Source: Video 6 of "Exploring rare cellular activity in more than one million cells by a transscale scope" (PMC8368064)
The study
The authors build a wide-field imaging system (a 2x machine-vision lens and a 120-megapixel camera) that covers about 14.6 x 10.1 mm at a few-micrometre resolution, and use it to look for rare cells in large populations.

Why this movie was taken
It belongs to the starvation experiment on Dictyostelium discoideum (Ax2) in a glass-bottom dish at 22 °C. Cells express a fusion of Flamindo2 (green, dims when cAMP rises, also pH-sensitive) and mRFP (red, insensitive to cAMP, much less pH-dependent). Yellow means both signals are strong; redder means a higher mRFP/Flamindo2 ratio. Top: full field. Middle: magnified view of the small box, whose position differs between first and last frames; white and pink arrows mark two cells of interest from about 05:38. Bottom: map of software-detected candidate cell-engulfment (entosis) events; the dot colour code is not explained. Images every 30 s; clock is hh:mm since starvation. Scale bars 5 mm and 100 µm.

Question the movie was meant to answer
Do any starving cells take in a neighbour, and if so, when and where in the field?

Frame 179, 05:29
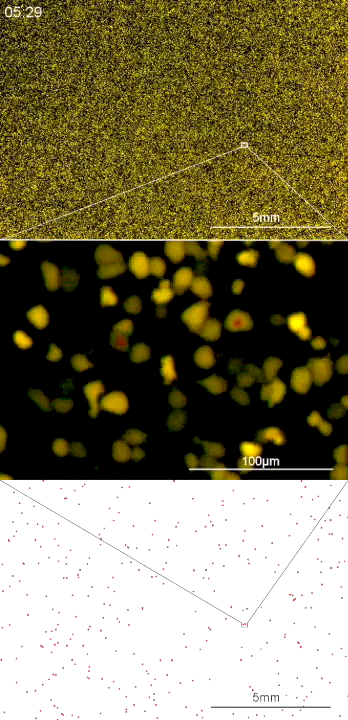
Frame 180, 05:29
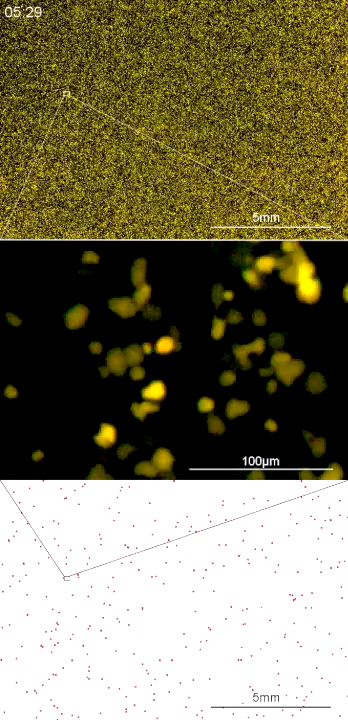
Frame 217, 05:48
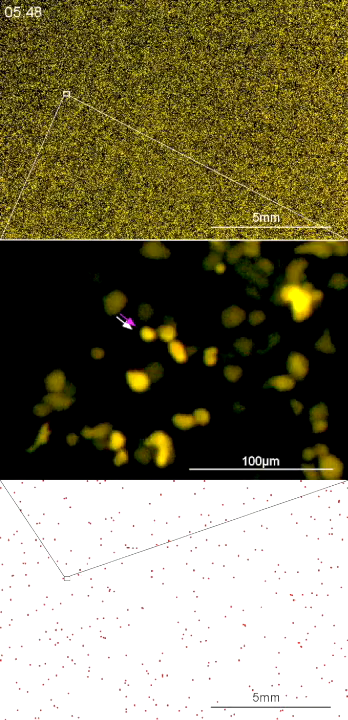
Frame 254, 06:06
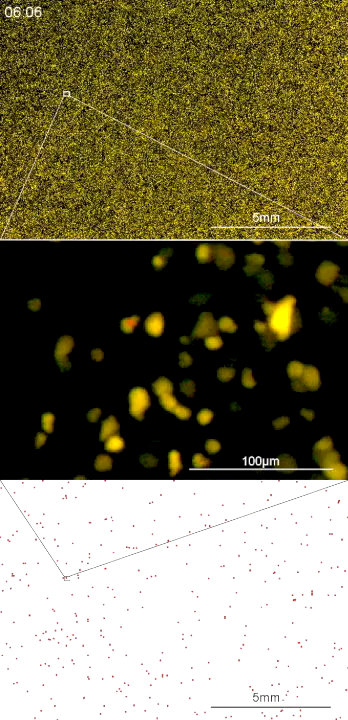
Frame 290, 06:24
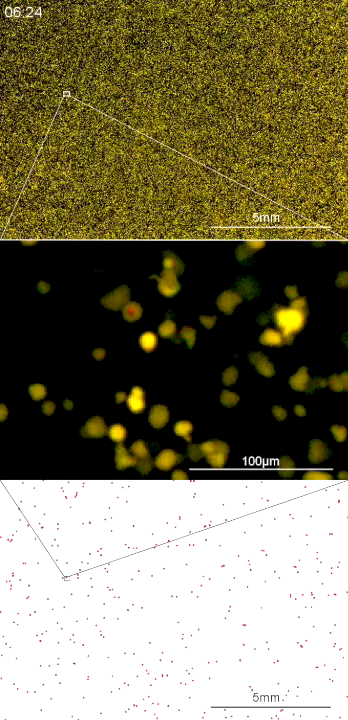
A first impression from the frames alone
A host carrying a swallowed cell still joins its neighbours' brief cAMP-like response, while the body inside does not recover. Seen: many cells dip in Flamindo2 across their whole outline at about 06:12-06:17. The marked host's cytoplasm goes from a ratio of about 1.15 to 1.34 and back, while its body rises to about 2.7 and stays there. Inference: engulfment does not take the host out of the signalling population, so it could still aggregate and carry its prey into the multicellular stage. The same dip also separates a recoverable cytosolic signal from a lasting compartment signal within one cell.

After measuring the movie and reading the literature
Amoeba holding a swallowed neighbour still answers signals
In one recording, one starving amoeba with a swallowed neighbour inside it showed the same brief signal change as the cells around it when a cAMP-like wave passed, while the swallowed body, already altered before the wave, stayed altered; the cell was not seen to join an aggregate.

Limits first. This is one host, one clear wave and one recording. No second host could be measured through a wave: an automatic search in Video 4 found only edge artefacts and was not validated. The sensor also reports pH. The host could not be followed into an aggregate.

Starving Dictyostelium cells relay pulses of cAMP, and a few swallow a neighbour. Does a cell with prey inside still answer the relay? Here one did. The window's ratio is flat until about frame 265, peaks at 269 and is back by 279. With the host left out, 12 of 12 tracked neighbours rise, 4 of them by more than 5%, against 2 of 76 tracks in control windows; the host rises 14%. Video 5, the authors' map of pulsing cells, independently marks a wave at this spot at about 06:12-06:17.

On its side away from the red body, the host went from 1.16 to 1.33 and back to 1.15. During recovery green rose from 80 to 89 with red steady, while the body stayed near 3. Blur from the body cannot give that. One host at the wave-free first site stayed flat.

Several measurements complicate this. The body was already at 2-3 before the wave, so its redness is not a failed recovery from the pulse; an acid phagosome, the authors' explanation, covers it. The host's far side drifts up again to 1.22 in frames 282-290, unexplained. It changed shape and dimmed in red at the onset. Two later waves in Video 4 gave no clean repeat, since the ring also reached 1.25 without a wave.

The developmental inference is not supported. The host rounded up as the wave came and moved only 1.5 µm in 11 min, third smallest among 21 tracked cells with a median near 7 µm. Video 4, which contains the same cell, shows it in place until about 06:56, after which it cannot be told from touching neighbours. Whether wave, engulfment or chance stopped it is untested.

The paper reports entosis, lasting red bodies and waves, and uses duration to tell them apart, but Fig. 6a ends at 5h57m, before the wave, and Figs 5, S6 and S7 plot no host. Among opened papers the nearest is on artificial giant cells, which keep normal cAMP rhythms; phagocytosis and chemoattractant signalling are separable. The response is thus expected. What remains new is one example in a cell holding a conspecific: a new case of a known kind, of modest interest.

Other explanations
1. Blur or movement of the red body into the cytoplasm measure (about 7%): against, the far side returns to 1.15 while the body stays near 3; for, the body moved from edge to centre at frames 264-268 and the 282-290 drift is unexplained.
2. Focus, shape or illumination change (about 3%): against, Video 5 shows a local wave, and at recovery the shape and red are steady while green rises; for, mean red fell as the host rounded. Bleaching is too slow: mRFP loses about 4% over roughly 80 min (Fig. S6).
3. A shared cytosolic pH change instead of cAMP: not separable with this sensor; the spread and recurrence of waves favour cAMP (about 7%).
4. Cytoplasm of an overlapping neighbour (about 3%): the host is an isolated round outline in frames 266-280.
5. A small response inside the body: cannot be excluded. Body green is 55 in the dip and 57 after, which overlying host cytoplasm could produce.
6. Rounding and stopping are caused by the wave: timing only, one cell; engulfment, coming division or chance serve as well.

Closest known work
Nearest opened: PMC8368064 (source): same cell, sensor and waves, and the pH reading of the body; does not measure the host during a wave.
PMC12824319 (opened, passages): giant multinucleate Dictyostelium show Flamindo2 cycles of about 7 min matching normal cells in the field; same point that an abnormal large cell stays in the relay; made by blocking division, no prey.
PMC5476428 (opened, passages): chemoattractant-receptor signalling and phagocytosis are separable; bacteria and beads, no cAMP imaging of a host.
PMC1790701 (opened, passages): D. caveatum engulfs live D. discoideum, prey becomes phagosomes; no cAMP imaging.
PMC4069001 and PMC6345914: listings only, not opened.
Left as new: a cytosolic wave response in one D. discoideum cell holding an engulfed conspecific.

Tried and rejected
Maximum core ratio as a body measure was noisy with the body at the edge; far-side pixels at least 8 px from the body were used for the host. Following the host in Video 4 by its reddest pixel jumped onto neighbours; centroid tracking replaced it. Following it into streams failed. An automatic search for more hosts in Video 4 returned edge artefacts and was not validated. Wave direction from binned medians was too weak to use. Literature searches gave no direct match.

